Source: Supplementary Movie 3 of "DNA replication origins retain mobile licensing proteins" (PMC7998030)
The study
The authors use purified budding yeast proteins in vitro, with no cells. They hold one 21.2 kbp DNA molecule, carrying an artificial origin, between two beads in a dual-beam optical trap and image labelled proteins by confocal scanning, to study how ORC and the MCM helicase behave on DNA.

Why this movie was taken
It is part of the experiments with ORC, Cdc6 and Mcm2-7/Cdt1 in ATPγS, a slowly hydrolysed ATP analogue. Green is JF549-ORC (Orc3 subunit labelled), red is JF646-MCM (Mcm3 subunit labelled); overlap looks yellow. No DNA stain is described. There is one panel. Scans cover the DNA and the edges of the beads, and proteins stuck to beads also give signal there. DNA is held at 2 pN during imaging, in protein-free buffer. One frame every 0.6 s; printed clock 0.0 to 35.4 s; scale bar 500 nm. The incubation time used for this movie is not stated.

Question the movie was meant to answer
Where are the ORC and MCM signals along the DNA, how do they relate to each other, and does their position change over time?

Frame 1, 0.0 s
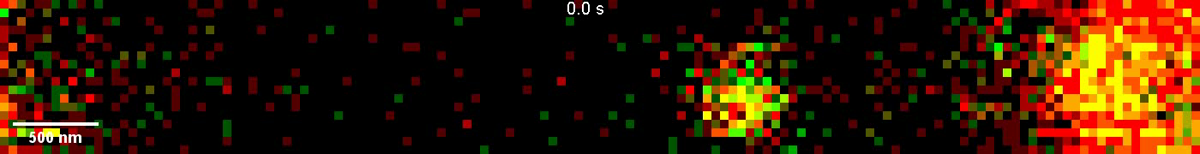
Licensing is the step that prepares origins for replication. In budding yeast, ORC binds origin DNA, Cdc6 joins it, and together they recruit Mcm2-7 carried by Cdt1. Other biochemical work shows that ATP hydrolysis is needed to complete loading, which ends with two MCM rings head to head around duplex DNA. ATPγS largely stalls the pathway at recruitment, typically as an ORC-Cdc6-Cdt1-MCM (OCCM) intermediate in which MCM already encircles DNA but is not stably loaded. Here purified proteins sit on one 21.2 kbp molecule held between two beads, with ORC labelled on Orc3 and MCM on Mcm3. The movie tests whether they stay together and whether they move.

At the start, ORC and MCM occupy the same place: a single cluster on the otherwise nearly empty DNA, roughly 1.5-2 µm from the edge of the strongly labelled bead, gives both signals. Because free protein is absent, these molecules probably remained bound from the incubation. Their overlap fits a recruitment complex, but the spot is diffraction-limited, so molecules up to about a kilobase apart would also merge. Photon noise makes its grain uninformative about stoichiometry. The bead signal is stuck protein. One frame cannot show mobility, nor, without a position marker, whether this is the origin.

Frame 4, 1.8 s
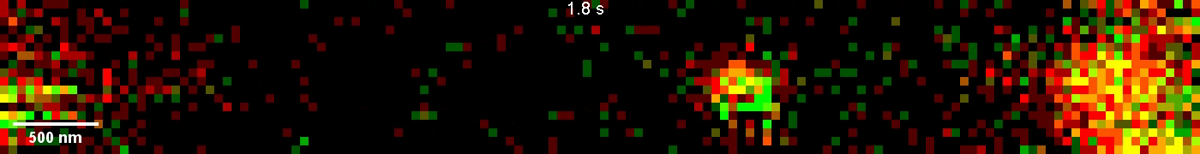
ORC and MCM stay together and hold their position on the DNA over these 1.8 s. Their shared cluster keeps the same distance from the strongly labelled bead to within roughly 100 nm (about 0.3 kb at this tension), and neither signal separates along the DNA or appears elsewhere on it. This fits a recruitment complex stalled by ATPγS, in which ORC-Cdc6 probably holds MCM in place. However, slow sliding, or two proteins bound independently nearby, would look the same over so short a time.

The cluster's changing outline and the ORC-rich patch on one side at 1.8 s are no larger than the frame-to-frame flicker. Shifts across the DNA axis probably reflect thermal motion of the tether during scanning and say nothing about sliding. MCM signal weakens over part of the bead, probably through dye bleaching or bead rotation, so later dimming of the DNA-bound cluster alone would not prove that MCM had dissociated.

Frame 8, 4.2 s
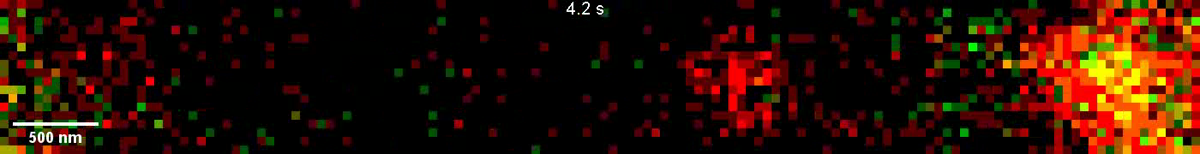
The cluster abruptly loses its ORC signal, while MCM stays on the DNA at the same place. ORC is still bright at 1.8 s, is gone by 2.4 s and does not return through 4.2 s. Loss within one scan interval suggests very few labelled ORC molecules, probably one. ORC may have dissociated, or its JF549 dye may have bleached with the protein still bound. Persistent ORC signal on the bead shows detection still works, but many dyes there would mask single-dye bleaching.

MCM shows no directional shift beyond about 30 nm (roughly 0.1 kb) over these 2.4 s. If ORC left, MCM can remain without it, probably because its ring already encircles the DNA, and has not yet visibly slid. If ORC only went dark, it may still be anchoring MCM.

MCM signal on the strongly labelled bead recovers only partly by 4.2 s and stays below its starting level, so bead motion and JF646 bleaching may both contribute to its weakening.

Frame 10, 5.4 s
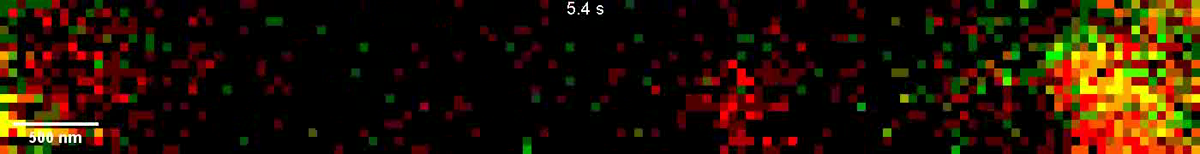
MCM remains on the DNA without detectable ORC and still does not slide. Its cluster keeps its distance from the strongly labelled bead to within about 100 nm (roughly 0.3 kb) in every scan. ORC signal has now been absent from the cluster for six consecutive scans, about 3 s, which makes a brief dye blink less likely. A longer dark state is still possible: in a companion movie of ORC alone, an ORC spot nearly disappears for about 9 s and then returns, more weakly, at the same place. ORC release, JF549 bleaching and a long dark state therefore all remain open.

If ORC did leave, MCM is not rapidly diffusing without it; some other contact with the DNA, or retained Cdc6 or Cdt1, which are unlabelled here, might hold it. If ORC is present but dark, a stalled recruitment complex would explain the fixed position more simply. Slow or occasional sliding could still be missed over 3 s.

The MCM cluster looks fainter and more ragged by 5.4 s. With so few photons, this could be scan-to-scan fluctuation, so it does not yet show bleaching or loss of an MCM.

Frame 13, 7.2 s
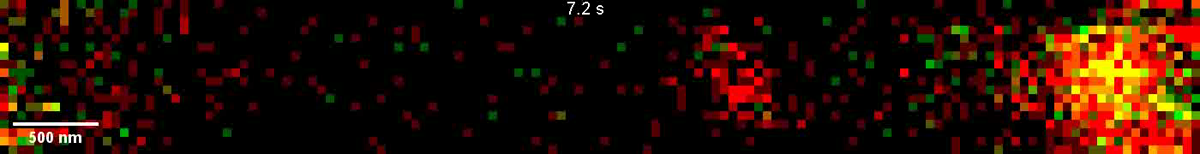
MCM stays bound at the same site, and its signal is back to roughly its earlier strength at 6.0 s, then weakens partway again by 7.2 s. The faint, ragged cluster at 5.4 s was therefore probably scan-to-scan fluctuation, not a stable loss of MCM or of its dye.

ORC signal has not returned to the cluster in nine scans, nearly 5 s, and no new ORC spot appears elsewhere on the DNA. With no free ORC in the buffer, a departed molecule could not be replaced, so lasting absence fits release as well as JF549 bleaching.

MCM's distance from the strongly labelled bead still varies by no more than about 100 nm, without a trend. If ORC has left, this argues against a freely sliding ring, since even modest diffusion, around 0.01 kb²/s, should begin to show over 5 s. Probably MCM is still held by dark ORC, by unlabelled Cdc6 or Cdt1, or by its own DNA contacts; one trace cannot choose between them.

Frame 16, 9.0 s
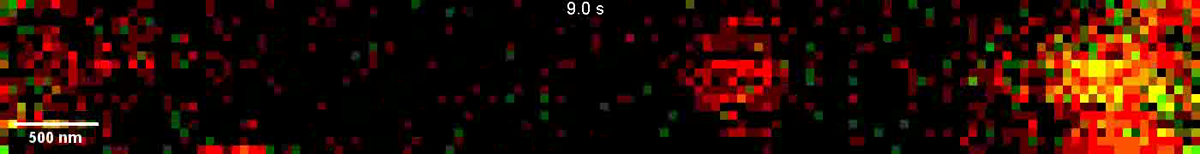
MCM stays bound at the same site with no lasting change. Its distance from the strongly labelled bead varies by only about 20 nm, without a trend, and its signal shows no sustained step down by 9.0 s. No labelled MCM has therefore clearly left or bleached, and MCM has now held its place for nearly 7 s after the ORC signal disappeared. This extends the evidence against a freely sliding ring; a lasting shift of about 0.2 kb should by now be noticeable, though smaller ones could be missed.

ORC remains undetected at the cluster through twelve consecutive scans. The few ORC-channel pixels over MCM at 9.0 s are no denser than background and do not mark its return. A bright speck between the cluster and bead at 7.8 s is too small and too brief to be a relocated ORC. At 9.0 s a strong MCM-channel streak appears near the opposite bead, but it fills one scan line well off the DNA axis, so it is probably a passing molecule or aggregate rather than MCM on the DNA. Longer absence still does not distinguish released ORC from bleached ORC that may be holding MCM in place.

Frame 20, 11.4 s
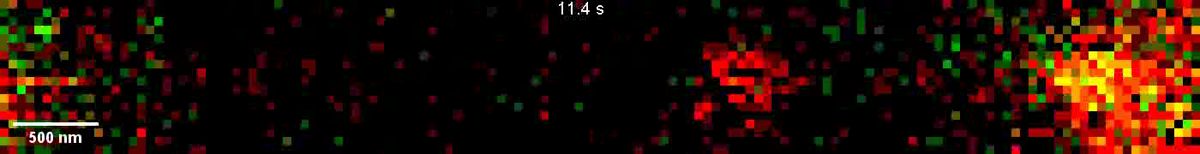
MCM remains bound in the same region, about 9 s after the ORC signal vanished. Its cluster thins at 9.6 s but recovers by 10.2 s and persists through 11.4 s. With no free protein to rebind, this recovery means MCM did not leave. The dip is probably photon noise, a brief dye blink or the tether moving partly out of focus.

From 9.6 to 11.4 s the MCM cluster's centre edges toward the strongly labelled bead by only about 30 nm (about 0.1 kb). That is no larger than the earlier scatter, and the ragged, dim cluster at 9.6 s makes its starting point uncertain, so it is not yet evidence of sliding. Later scans would have to continue the trend.

ORC is still undetected at the cluster after sixteen scans; the isolated ORC-channel pixels over MCM do not persist in one place. MCM therefore still looks held rather than freely diffusing, whether by dark ORC or by other contacts.

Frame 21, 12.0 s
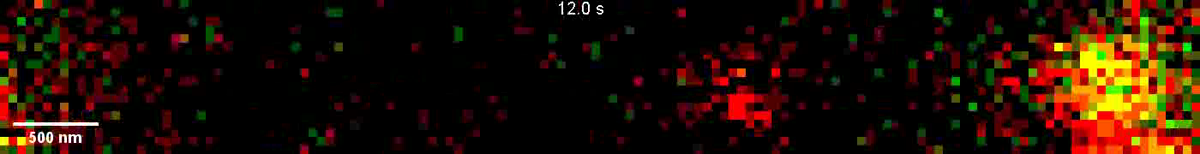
MCM stays bound at the same site, and the possible creep toward the strongly labelled bead does not continue. At 12.0 s the cluster's centre lies slightly back from that bead, within the usual scatter of about 100 nm (roughly 0.3 kb), so the drift from 9.6 to 11.4 s was most likely localisation noise rather than sliding. MCM has now kept its place for almost 10 s since the ORC signal vanished, so it still behaves as held rather than freely diffusing.

Most of the MCM signal now sits to one side of the DNA axis and covers a smaller area. Sliding would move it along the DNA, so this sideways shift probably reflects tether motion during the scan. One sparser scan does not show loss of an MCM or bleaching of its dye.

ORC remains undetected at the cluster, apart from a single mixed-signal pixel no stronger than earlier isolated ones, so release and bleaching both remain possible.

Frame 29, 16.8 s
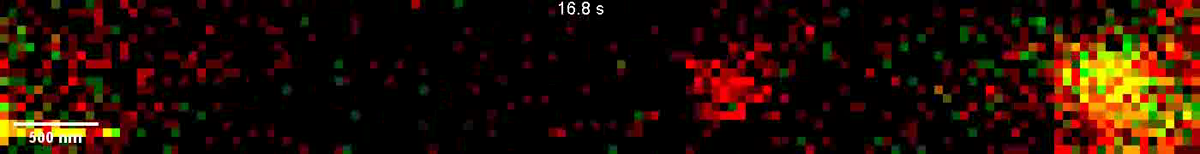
MCM remains bound at the same site, now more than 14 s after the ORC signal vanished. Its centre moves by about 40 nm (roughly 0.1 kb) at most. It lies slightly farther from the strongly labelled bead at 15.0 and 16.8 s, but between those times it returns partway, so this is scatter rather than directed sliding. A ring diffusing at 0.01 kb²/s would typically wander about 0.5 kb in this time, so the case for restrained MCM is stronger, though a single trace could stay close by chance.

The MCM signal spreads and breaks up between 13.8 and 15.0 s, then is dense and compact again at 15.6 s. No second spot separates from it, so this probably reflects photon noise and tether motion rather than MCMs moving apart or leaving.

ORC shows no sustained return. MCM may still be held by dark ORC, by unlabelled Cdc6 or Cdt1, or by its own grip on DNA.

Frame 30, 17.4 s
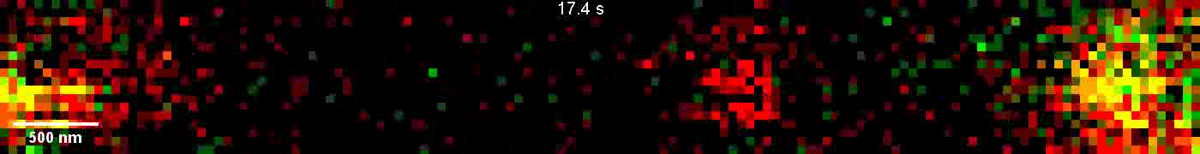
MCM stays bound at the same site, now 15 s after the ORC signal vanished, with no visible change in its behaviour. The cluster's centre lies slightly nearer the strongly labelled bead than at 16.8 s, by no more than about 100 nm (roughly 0.3 kb). This undoes the small outward offset seen then, as expected of scatter around a fixed position rather than sliding in one direction. Its strength is similar, so no MCM has clearly left or bleached.

ORC is still not detected over MCM. The largest change is at the opposite bead, where a patch carrying both ORC and MCM signal shifts across the DNA axis. This is protein stuck to the bead, probably moved by bead rotation or motion during the scan, so it is not ORC or MCM arriving on the DNA.

What restrains MCM, whether dark ORC, unlabelled Cdc6 or Cdt1, or its own DNA contacts, remains unresolved.

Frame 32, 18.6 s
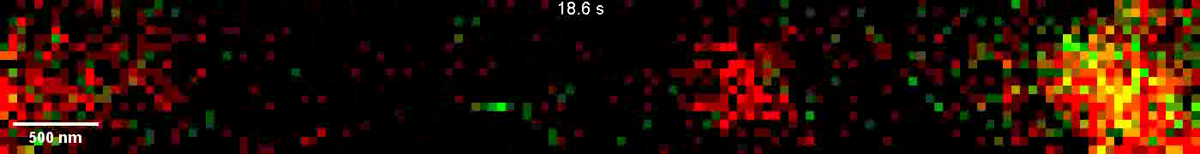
MCM stays bound at the same site, now about 16 s after the ORC signal vanished. Its centre moves by less than about 100 nm (roughly 0.3 kb) and returns, and its overall signal is similar, so there is still no sign of sliding, MCM loss or bleaching. Its uneven outline is within the usual scatter.

ORC does not reappear over MCM. At 18.6 s a short ORC-channel streak appears about 1.5 µm from MCM, toward the opposite bead, but it is confined to essentially one scan line. A molecule staying on the DNA should spread over several lines, so this is more likely a stray fluorescent molecule passing through or a noise burst than ORC relocating.

On the opposite bead, the patch carrying ORC and MCM fades over two scans, with ORC falling most. Bead rotation or focus change probably contributes; JF549 bleaching may too, but this cannot show which removed ORC's signal from the DNA.

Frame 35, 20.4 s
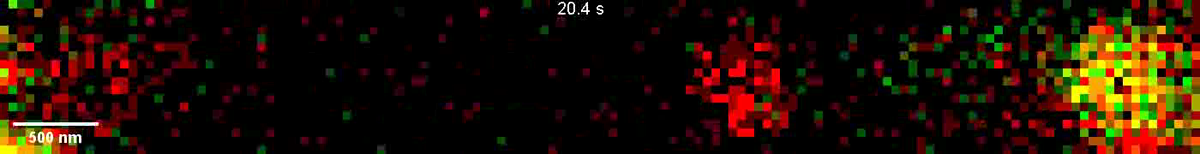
MCM stays bound at the same site, now 18 s after the ORC signal vanished. Its centre stays within about 100 nm (roughly 0.3 kb) along the DNA, with no trend toward either bead, so it still behaves as restrained rather than freely sliding. MCM signal is compact and strong at 19.2 s, sparser and interrupted across the DNA axis at 19.8 s, and partly recovered at 20.4 s. Photon noise, brief dye blinking or tether motion between scan lines could produce this; it is not a sustained step that would indicate MCM loss or bleaching.

The ORC-channel streak seen away from MCM at 18.6 s is gone by 19.2 s and does not recur, which supports a passing molecule or noise burst over ORC settling at a new site. A faint MCM-channel streak at 19.2 s, about 1 µm from MCM toward the strongly labelled bead, lies on the DNA axis, but it too fills one scan line and is gone by 19.8 s, so it does not show MCM sliding or a second bound MCM. ORC remains undetected over MCM while still clear on the strongly labelled bead, so ORC release and dye bleaching remain equally open.

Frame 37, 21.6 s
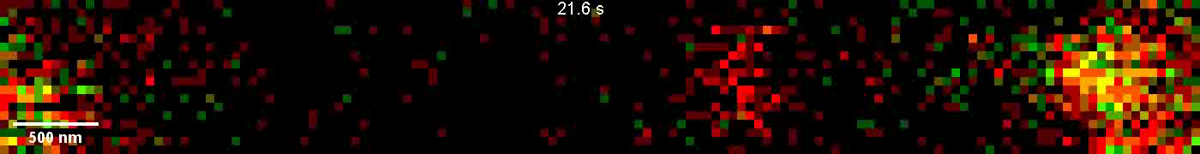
MCM stays bound at the same site, now 19 s after the ORC signal vanished. Its centre still varies by less than about 100 nm (roughly 0.3 kb) along the DNA, so it continues to look restrained rather than freely sliding. MCM signal is confined to fewer scan lines at 21.0 s, then is spread out and sparser at 21.6 s. Similar dips have recovered before, so this does not yet show MCM loss or dye bleaching.

ORC does not return to MCM. An ORC-channel streak beside the strongly labelled bead at 21.0 s fills one scan line and is gone by 21.6 s. Like the one at 18.6 s, it is probably a molecule passing through, perhaps shed from a bead, or a noise burst, not ORC settling on DNA.

On the opposite bead, mixed ORC and MCM signal is stronger again, so its earlier fading was probably mostly bead motion rather than JF549 bleaching.

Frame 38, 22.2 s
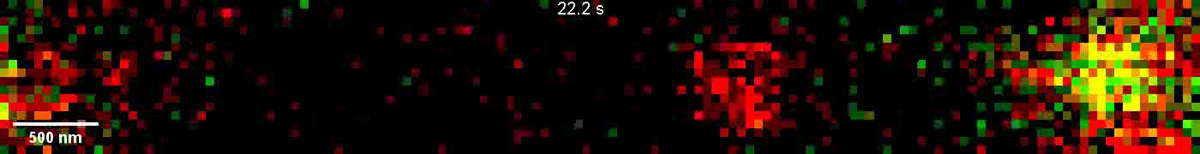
MCM stays bound at the same site, now almost 20 s after the ORC signal vanished, and its signal recovers. The sparse, spread cluster at 21.6 s is dense and compact again at 22.2 s. With no free protein in the buffer to replace a lost MCM, this recovery means the weaker scans did not record MCM leaving or its dye bleaching permanently. Photon noise, brief JF646 blinking or tether motion during the scan remain the likely causes. The cluster's centre is unchanged along the DNA to well within 100 nm (roughly 0.3 kb), so MCM still looks restrained rather than freely sliding.

ORC does not return: one mixed-signal pixel at the cluster's edge is no more than the isolated counts seen before. ORC signal on the strongly labelled bead remains bright, so detection still works, but whether the DNA-bound ORC left or only went dark is still unresolved.

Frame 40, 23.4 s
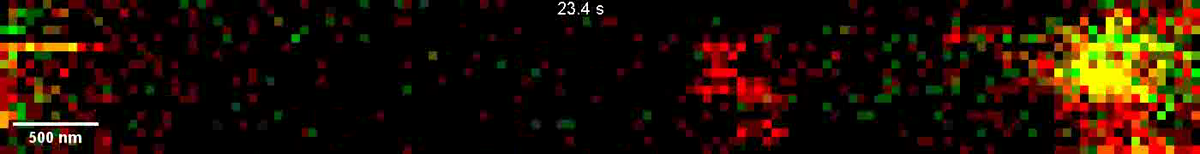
MCM stays bound at the same site, now about 21 s after the ORC signal vanished, and still looks restrained. Its signal eases at 22.8 s and at 23.4 s is near its usual average, but the cluster is broken, with one part offset from the other by roughly 200 nm along the DNA. This offset is within the width of a diffraction-limited spot, and the combined centre has moved by only about 20 nm, so sparse photons or tether motion between scan lines explain it better than two MCMs separating or one sliding. Because the total signal is not unusually low, nothing here indicates MCM loss or bleaching.

ORC does not return to MCM. At the opposite bead, a streak carrying both signals fills one scan line at 23.4 s. It is probably a passing protein aggregate or brief bead motion, not an ORC-MCM complex arriving on DNA.

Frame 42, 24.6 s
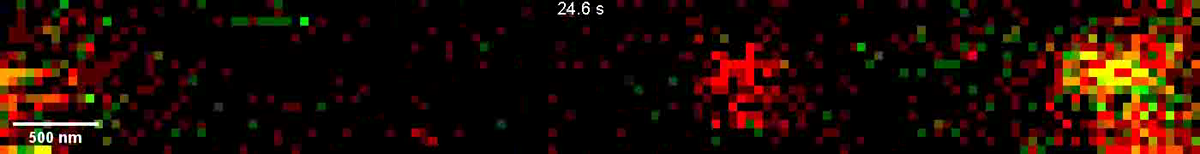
MCM stays bound at the same site, now about 22 s after the ORC signal vanished, and its signal recovers again. The two offset parts seen at 23.4 s are a single cluster at 24.0 and 24.6 s, which supports sparse photons or tether motion over two MCMs separating. The cluster's centre moves by well under 100 nm (roughly 0.3 kb) along the DNA, so MCM still looks restrained rather than freely sliding.

ORC does not return to MCM. A short ORC-channel streak at 24.6 s, about 2.7 µm from MCM toward the opposite bead, fills one scan line and lies off the DNA axis, so it is probably a passing molecule or noise burst. The dual-signal streak at the opposite bead is gone by 24.0 s, as expected of a transient.

On the strongly labelled bead, ORC signal falls over these scans. Bead motion or JF549 bleaching could cause this, and neither explains which removed ORC's signal from the DNA.

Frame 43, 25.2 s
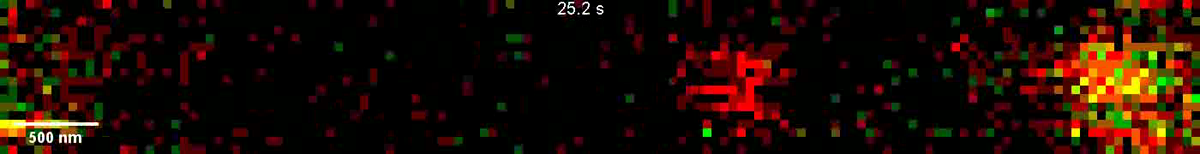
MCM stays bound at the same site, now almost 23 s after the ORC signal vanished, and still looks restrained. Its signal spreads somewhat more along the DNA at 25.2 s, but a few scan lines make up most of that spread. The cluster's centre moves by well under 100 nm (roughly 0.3 kb), so this is scatter rather than sliding. A ring diffusing at 0.01 kb²/s would typically have wandered about 0.7 kb by now, though one trace could stay close by chance.

ORC does not return: a lone ORC-channel pixel at the cluster's edge lies off the DNA axis and is no more than background. The ORC-channel streak far from MCM at 24.6 s is gone, as expected of a passing molecule or noise.

At the opposite bead, the patch carrying both signals shifts across the DNA axis again, probably through bead motion, so no protein has moved onto the DNA.

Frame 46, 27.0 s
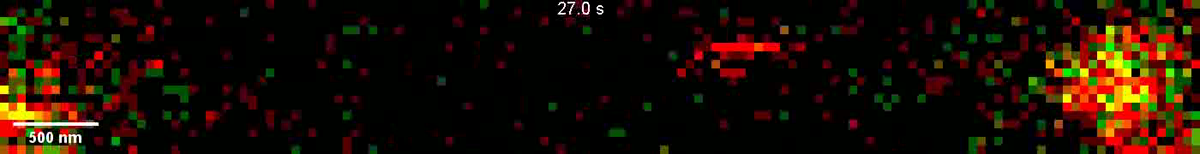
MCM is still bound at the same site at 26.4 s, about 24 s after the ORC signal vanished, but its signal may be cutting out during the 27.0 s scan. MCM is sparse at 25.8 s and, though more compact, no brighter at 26.4 s, at roughly two thirds of its 25.2 s signal. Such levels lie within earlier dips, so they do not by themselves show a lost dye. At 27.0 s a few adjacent scan lines carry strong MCM signal and the remaining lines across its usual position are nearly empty. If the lines were recorded in that order, MCM could have left the DNA or its JF646 dye could have bleached or blinked partway through the scan. Tether motion could also truncate the spot, as a similar one-sided signal at 12.0 s recovered. Only lasting absence would establish loss.

What remains of MCM lies within about 100 nm (roughly 0.3 kb) of its earlier position along the DNA, so sliding does not explain the change. ORC does not return. The strongly labelled bead keeps its MCM signal, so detection has not failed generally.

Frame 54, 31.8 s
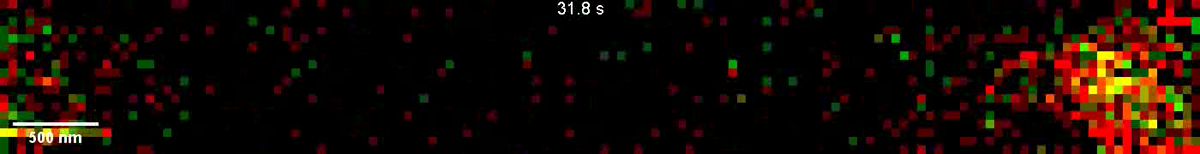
MCM signal is now lost from the DNA. MCM is undetectable at its site by 27.6 s and has not returned by 31.8 s, far longer than its earlier dips, so the truncated spot at 27.0 s probably caught the loss partway through that scan. Such an abrupt drop to background suggests one labelled MCM, as expected of a recruitment complex stalled with a single ring, although unlabelled MCM would be missed.

Its JF646 dye may have bleached, or MCM may have dissociated, as an incompletely loaded ring could. Sliding is unlikely: no MCM appears elsewhere on the DNA, and reaching the nearer bead would need several kilobases within about a second after 25 s of near-immobility. Because DNA is unstained, a broken tether is also possible. MCM signal on the strongly labelled bead persists, so detection works.

ORC does not reappear. MCM signal therefore outlasted ORC signal by about 25 s without visible sliding.

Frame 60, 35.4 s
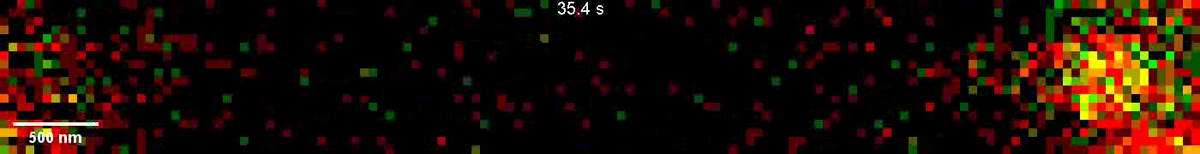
The DNA carries no detectable ORC or MCM through the end of the movie. MCM has now been absent from its site for 14 consecutive scans, almost 8 s, so a brief JF646 blink is unlikely. Bleaching, dissociation and a broken tether all remain possible. With no free protein in the buffer, a released complex could not be replaced.

The changes at the opposite bead are stuck protein. Bands carrying both ORC and MCM signal appear there at 32.4, 33.0 and 34.8 s, but shift or vanish between scans. Bead motion or a loosely attached aggregate probably causes them, and no protein moves from there onto the DNA.

Across the movie, ORC and MCM began together, ORC signal was lost first, and MCM signal stayed within about 0.3 kb for some 25 s before being lost. This fits a recruitment complex held in place under ATPγS, but one trace cannot show whether ORC stayed bound but dark, or whether the site is the origin.

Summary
Licensing places MCM helicases on DNA before replication. Other work shows that ORC and Cdc6 recruit Mcm2-7/Cdt1, and that ATP hydrolysis is needed to load two MCM rings head to head. ATPγS largely stalls this at recruitment, typically as an ORC-Cdc6-Cdt1-MCM complex with a single MCM hexamer [PMC3936773]. Here ORC and MCM begin in one shared cluster (0.0 to 1.8 s) on otherwise nearly empty DNA. ORC signal disappears within one scan, by 2.4 s, and never returns to the cluster. MCM stays in place for about 25 s more, its centre scattering by about 20 nm (0.06 kb) around one position, within 80 nm overall and without a trend; its dips in signal recover until the last. MCM signal weakens from 25.8 s, is truncated at 27.0 s, gone by 27.6 s and still absent at 35.4 s. Without free protein, nothing could replace a lost molecule. MCM therefore behaves as if held in place, as a recruitment complex would be, rather than freely sliding. Each signal's loss could be release or dye bleaching: both dyes' signals on the strongly labelled bead fall by about half during the movie, so bleaching is plausible on this timescale. A broken tether could also explain the final loss.

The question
The movie answers this partly. ORC and MCM occupy one site, roughly 1.5-2 µm from the edge of the strongly labelled bead, and overlap from 0.0 to 1.8 s. Their centres differ by only about 20-45 nm (about 0.1 kb) in all four scans, which fits one complex, although channel misalignment or two neighbouring proteins could give the same. Their position does not visibly change: MCM alone occupies the same place at 9.0, 18.6 and 23.4 s, and no signal moves along the DNA before MCM is lost (35.4 s shows empty DNA). MCM's spread does not clearly grow with time, so any diffusion is probably slower than about 0.001 kb²/s. In a companion movie, a mobile ORC wanders about 3 µm in roughly 25 s, so such motion would have been obvious. ORC's own immobility is seen for only about 2 s. Without a position marker, the site cannot be called the origin, and lasting shifts below roughly 0.1 kb would be missed.

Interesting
1. MCM stays put long after ORC signal vanishes. ORC may be bound but dark, or MCM may be held by Cdc6, Cdt1 or its own DNA contacts. A long dark state is possible: in a companion movie an ORC spot fades for about 9 s and returns in place. Nor does immobility identify a recruitment complex, because MCM loaded with ATP and washed with high salt also moves only about 100 nm in 25 s in another companion movie. The immobility is clear, its cause is not. Test: vary laser exposure, label ORC with a second dye, label Cdc6 and Cdt1, and challenge with high salt, which should strip incompletely loaded MCM.

2. Both signals end abruptly, suggesting one labelled ORC and one labelled MCM, as expected of a single-ring intermediate. MCM's strength is close to that of the last remaining MCM dye in the companion movie of loaded MCM, if both were imaged alike. Confidence is moderate for each, because photon noise is high and unlabelled protein is invisible. Test: count bleaching steps over many molecules with known labelling efficiency, and compare with ATP.

3. Only one lasting cluster occupies the DNA, which may reflect sequence-selective recruitment or merely sparse binding. Confidence is low from one molecule. Test: map many molecules with the DNA orientation marked, and repeat with a mutated origin.

